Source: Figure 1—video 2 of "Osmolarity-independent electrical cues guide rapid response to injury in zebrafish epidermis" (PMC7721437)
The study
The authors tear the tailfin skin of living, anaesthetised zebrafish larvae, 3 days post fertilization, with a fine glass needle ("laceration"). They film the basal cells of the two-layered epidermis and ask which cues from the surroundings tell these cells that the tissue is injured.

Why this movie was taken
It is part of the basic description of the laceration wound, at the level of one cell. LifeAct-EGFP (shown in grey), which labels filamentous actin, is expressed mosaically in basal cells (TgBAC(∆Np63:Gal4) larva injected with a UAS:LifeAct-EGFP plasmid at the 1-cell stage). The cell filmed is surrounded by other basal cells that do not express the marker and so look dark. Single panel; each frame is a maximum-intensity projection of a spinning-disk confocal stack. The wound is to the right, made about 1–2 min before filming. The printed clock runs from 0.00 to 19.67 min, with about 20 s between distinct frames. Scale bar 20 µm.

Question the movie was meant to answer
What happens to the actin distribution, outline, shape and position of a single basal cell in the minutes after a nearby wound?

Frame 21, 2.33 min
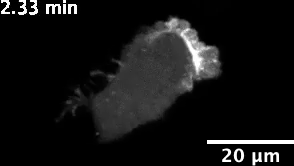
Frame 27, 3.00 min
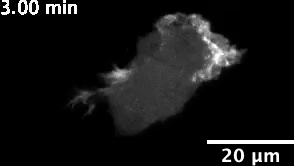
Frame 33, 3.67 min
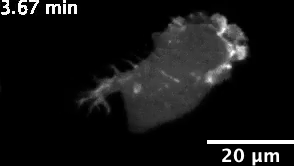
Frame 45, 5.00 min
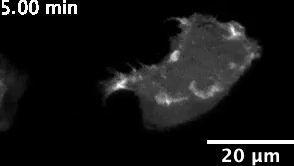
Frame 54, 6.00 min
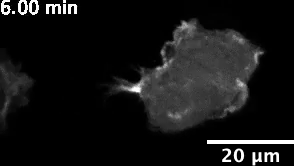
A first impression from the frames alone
Actin bands with two apparent origins, one detaching from the front and one arising inside the body, merge and split before a new flank lobe forms. Seen: the patch at the cap's wound-side base (3.67 min) lengthens inward from the margin (4.00-4.33 min) and becomes a curved band over the body by 5.00 min. A second band grows from a faint patch deep in the body, just below the short rod, that is visible at 4.00 min and not connected to any margin. The two join, sweep to the flank, and part again; one portion arrives as a lobe opens, while the other reaches the rear without a large lobe. Known: self-propagating actin waves occur in other cells and can start protrusions. Inference: retrograde flow could carry the first band but does not easily explain a patch born away from the edge. An excitable cortex that can fire spontaneously would explain both, and could be how the cell loses its single front. The projection hides whether the bands are dorsal or ventral.

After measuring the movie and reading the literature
Travelling actin bands cross a wounded skin cell
Minutes after a nearby wound, one fish skin cell that is losing its single front shows two bright actin bands sweeping sideways to its edge; one of the two starts well inside the cell's outline, and a thin new lobe opens where the other arrives.

The tests that would settle the mechanism could not be run: the file has no depth, no bleach marks and no second reporter, and no other movie isolates single cells. What follows rests on one cell and two bands.

About three minutes into the movie the cell is giving up the actin-rich cap it had turned toward the wound. Bright actin peaks near 1.67 min and falls about threefold by 4.67 min. Meanwhile small spots and a short rod appear in mid-body, and two bands follow.

The first begins at the cap's base. At 4.00 and 4.33 min it is joined to the margin, its tip 6 um inward; by 4.67 min it is separate at the thresholds used. The second starts as a faint patch below the rod, 6-8 um from the nearest projected outline. It fades slightly, then brightens 12- to 28-fold, depending on the starting image, while moving to the flank. No comparable deep patch exists before 3.33 min; of several that appear then, one leads into a band. Both bands outrun the cell: the second moves 2.7-4.4 um/min where margin and centroid move about 1.5, the first 4.6-6.6 where the margin moves 2.4-3.5. They touch at 5.33 min; fusion depends on threshold. A thin lobe opens as the first arrives, on a margin already advancing; the second arrives without one. The observation stands, with 'merge' weakened.

The reading is only partly secured. For the interior-born band, travelling new assembly is the best explanation: transport does not easily give its rise or its outward path. For the first band, the edge of a lamellipodial sheet sliding past its own body is at least as likely, since it becomes the lobe's rim and shows no net gain of signal. A maximum projection hides a dim sheet against a brighter body, so the baseline returning behind the crest cannot decide, and texture did not separate the two. Excitability is untested. The bands cannot be said to cause the loss of the front, because the cap was already fading.

I found no mention or plot of this in the paper's passages, Figure 1 or its supplement; Figure 1C stops at 4 min with the first faint patches unmarked. Waves born away from the edge, and protrusion on arrival, are known in cultured cells, and keratocytes are listed among wave-bearing cells. What is left as new is one instance inside living, wounded skin. The original z-stack would settle most of it.

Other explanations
1) Leading edge of a lamellipodial sheet, or a fold, under or over the cell's own body: about 0.25 for B, 0.4 for A. For: A is continuous with the cap base at 4.00-4.33 min and its front becomes the rim of the thin lobe. Against for B: first seen as a patch joined to no margin; a dim stalk or dorsal ruffle cannot be excluded.
2) Retrograde flow or transport of cap actin: about 0.05 for B, 0.15 for A. For A: starts at the cap base, tip first runs inward, no net gain of signal. Against: both bands then go outward; B rises steeply.
3) Slanted side wall or basal footprint boundary seen through the body: about 0.1. For: a static intensity gradient inward from the margin exists before the bands. Against: the crest moves relative to it and is transient.
4) A neighbour's process crossing: under 0.03; neighbours are unlabelled and the other labelled cell is far to the left.
5) Cell drift, compression, focus or bleaching: under 0.03; speeds exceed margin and centroid and the frame check is clean.

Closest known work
Nearest opened: PMC12380181, review: ventral actin waves cause protrusion as they reach the cell edge and occur in many cell types, keratocytes included (Barnhart 2011, 2017, cited there; not opened). The source paper says isolated basal epidermal cells are called keratocytes. Same: the kind of behaviour and a closely related cell. Left as new: one instance in a basal cell in living skin during the wound response, with an interior start.
PMC3206032 (opened): ventral F-actin waves in cultured U2OS cells, independent of the edge, 1.61 +/- 1.06 um/min. Same: edge-independent start. Different: cultured human cells, TIRF; here 2.7-4.4 um/min for B.
PMC6705860 (opened): microglia dorsal waves, 2.5 um/min, going from the leading edge inward; here outward.
Not opened, search summary only: PMC3086868 (keratocyte shape and adhesion), PMC4289068 (circular dorsal ruffles), PMC10918254 (cortical excitability and wounding, Xenopus embryos).
Nine searches (22-24, 32-34, 37-39) returned no paper on such bands in zebrafish basal cells in vivo; the search covers openly licensed titles and abstracts only.

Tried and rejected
Texture ahead of and behind the bands, as a test for a newly laid sheet: no consistent difference. Intensity step across the band: mostly the pre-existing gradient. Growth of A: dip and recovery only, no net gain, so my earlier statement that both bands brighten is withdrawn. Clean fusion: threshold-dependent. Repeat in video 3: an interior-looking crescent at about frames 45-60 may be a follower cell's front; not counted. Repeat later in the main movie: small patches, one deep at 13.67-14.0 min, none grows and travels like B.

